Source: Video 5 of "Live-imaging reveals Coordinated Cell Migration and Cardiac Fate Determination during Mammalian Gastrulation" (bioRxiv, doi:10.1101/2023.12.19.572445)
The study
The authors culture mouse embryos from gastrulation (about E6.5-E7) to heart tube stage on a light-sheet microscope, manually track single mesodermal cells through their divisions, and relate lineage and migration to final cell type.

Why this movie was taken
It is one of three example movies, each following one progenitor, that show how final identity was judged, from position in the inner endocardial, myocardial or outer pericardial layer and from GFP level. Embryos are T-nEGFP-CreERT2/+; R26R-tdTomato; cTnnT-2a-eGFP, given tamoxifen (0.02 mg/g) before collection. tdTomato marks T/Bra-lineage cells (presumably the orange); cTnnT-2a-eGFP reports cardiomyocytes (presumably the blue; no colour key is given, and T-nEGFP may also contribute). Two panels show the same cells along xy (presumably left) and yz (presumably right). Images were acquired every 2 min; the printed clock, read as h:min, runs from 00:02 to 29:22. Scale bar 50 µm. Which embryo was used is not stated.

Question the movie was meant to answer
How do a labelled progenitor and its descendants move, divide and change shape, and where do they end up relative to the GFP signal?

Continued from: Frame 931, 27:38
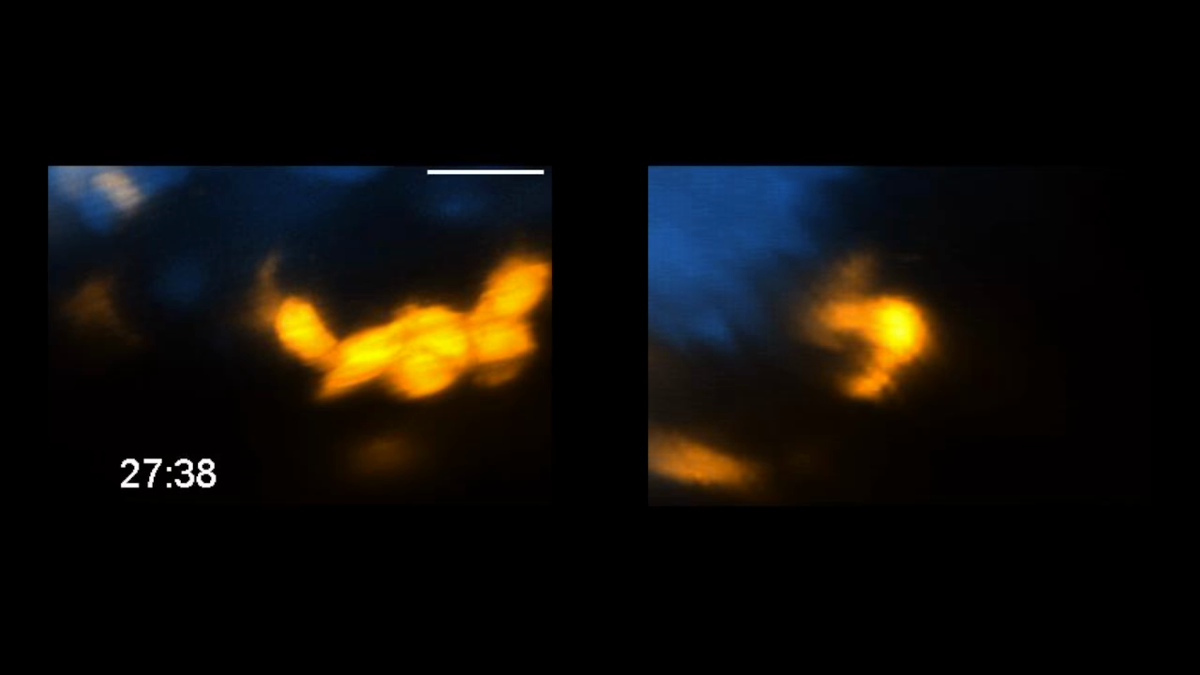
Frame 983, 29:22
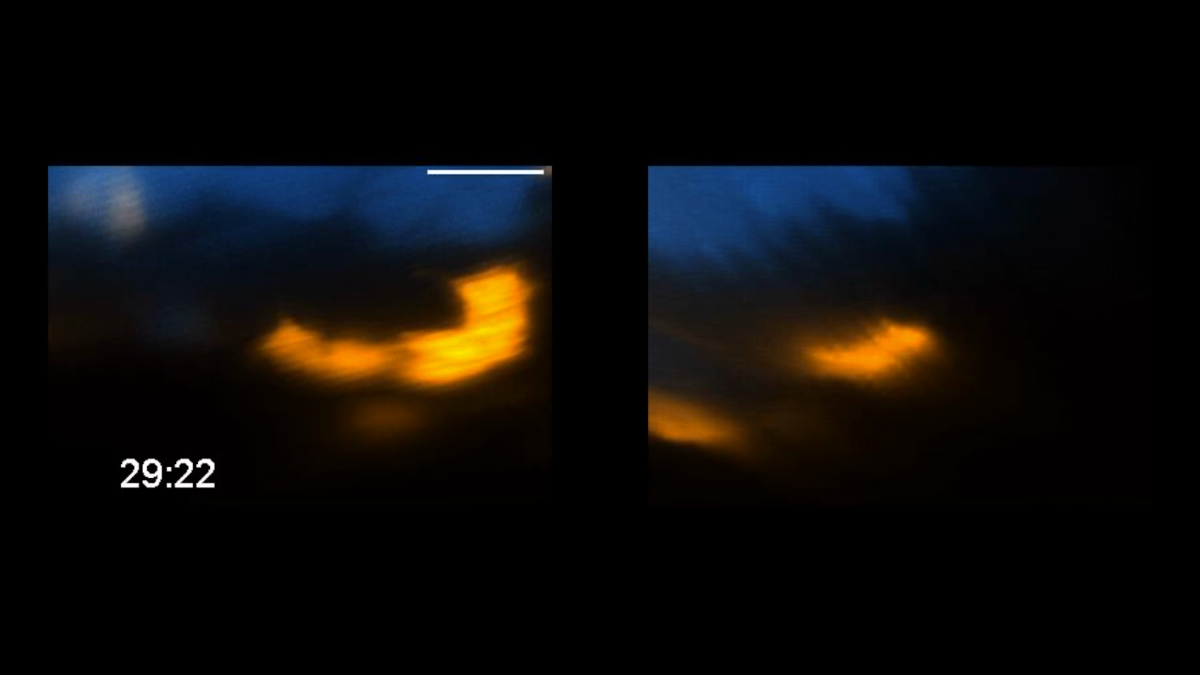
The tracked clone ends as a flattened, curved sheet outside the myocardium, the arrangement expected of a covering layer and consistent with the opening title's label of pericardium progenitor. In yz the section through its inner cells loses the lower arm by 28:30 and becomes an oblique plate about 55 by 20 µm by 29:22, while in xy the domed cluster thins into a smooth band. Seams blur and no division is evident, so six cells remains the best estimate for the row.

The dim body at the inner end rounds up by 28:02, shows a seam against the innermost tracked cell at 28:10 and lies apart from it by 28:34 before fading. It was thus a separate cell, which makes the earlier long strands probably its own, and the dim yz arm toward the myocardium was likely this cell rather than an anchor of the clone. A short spike from the upper outermost cell, present at 28:30–28:46, is gone by 29:02. The inner pair remains joined to the outer group only by a faint bridge.

GFP returns in xy beyond a dark gap, perhaps fluid or unlabelled tissue, while the clone has no detectable GFP. Edges of clone and myocardium remain stepped, suggesting motion during acquisition. Other work finds beating begins in the crescent before the linear tube (PMC5059139), so heartbeat is plausible, but 2-min sampling cannot resolve it. With myocardium on one side only, pericardium is the likeliest fate; the frames alone do not exclude endocardium.

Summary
Nascent mesoderm moves as loose, protrusive cells, proliferates, and sorts into layers as neighbours become cardiomyocytes. One spindle-shaped T-lineage progenitor (00:02), named a pericardium progenitor in the opening title, rounds up and divides at 03:34–03:38. Its daughters repeatedly extend and retract processes, meet other labelled cells and separate again, partly carried by tissue flow. They divide at about 13:16 and 13:40, giving four cells if tracking is right. Faint GFP emerges in unlabelled neighbours from about 14:15 and strengthens to 22:42, consistent with cardiomyocyte differentiation. Meanwhile, one wedge-shaped granddaughter and the other daughter's pair join into a band from about 18:50, while the wedge's sister stays mostly cropped at the field's edge. Third divisions, at about 21:00 (wedge), 22:48 and 23:04 (the pair), bring the visible row to about six cells. A separate dim labelled cell migrates past the band, probably divides near 21:56 and sends transient strands along the myocardium. The row packs along the myocardium's border, then thins into a curved sheet separated from GFP-positive tissue by a dark gap at 29:22.

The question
The movie answers partly. Movement, shape change and the first two division rounds are clear (03:38, 13:18, 13:42). The progeny change from separate, angular cells (10:22, 17:10) to a packed row (22:42) and a curved sheet (29:22). Third-round splits are caught between consecutive sampled frames but rounding is less clean, and the outermost cell's is least certain. The row ends beside, not within, GFP-positive tissue: its GFP-channel signal falls to background by 28:18 while the myocardium stays bright, so the paleness at 22:42 was overlap. The cropped cell at the field's edge, possibly the fourth branch, also shows no GFP by 27:02. A non-myocardial fate is therefore well supported. The authors' title gives pericardium, and the yz views agree by placing the inner cells on the myocardium's apparently outer side. Without a visible endocardium or lumen, these frames alone do not exclude endocardium.

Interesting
1. Sister cells kept similar timing. Second-round sisters divided about 25 minutes apart after 9.7- and 10.1-hour cycles, and the third-round pair about 15 minutes apart after roughly 9.1 and 9.4 hours, whereas their cousin, the wedge, took about 7.7 hours. Inherited cell-cycle state could explain this. Confidence is moderate for the second round and low to moderate for the third. A FUCCI reporter and nuclear marker, comparing sisters with unrelated neighbours, would test it.

2. Clone branches that had separated rejoined through a persistent process (17:26–18:50), whereas contact with the dim labelled cell ended in separation (28:10–28:34). Selective adhesion could gather cells of similar fate, although packing by growing myocardium could do the same. Confidence is high that the branches rejoined in outline, low for the mechanism. Membrane and cadherin imaging, with mosaic cadherin loss, would separate these.

3. Stepped edges appear in both clone and GFP-positive tissue from about 27:02 but not at 22:42. Early heartbeat could be moving the clone passively; beating is known to begin in the cardiac crescent (PMC5059139). Confidence is low to moderate, since stage vibration would look similar. Fast single-plane imaging with a calcium reporter, before and after blocking contraction, would test it.

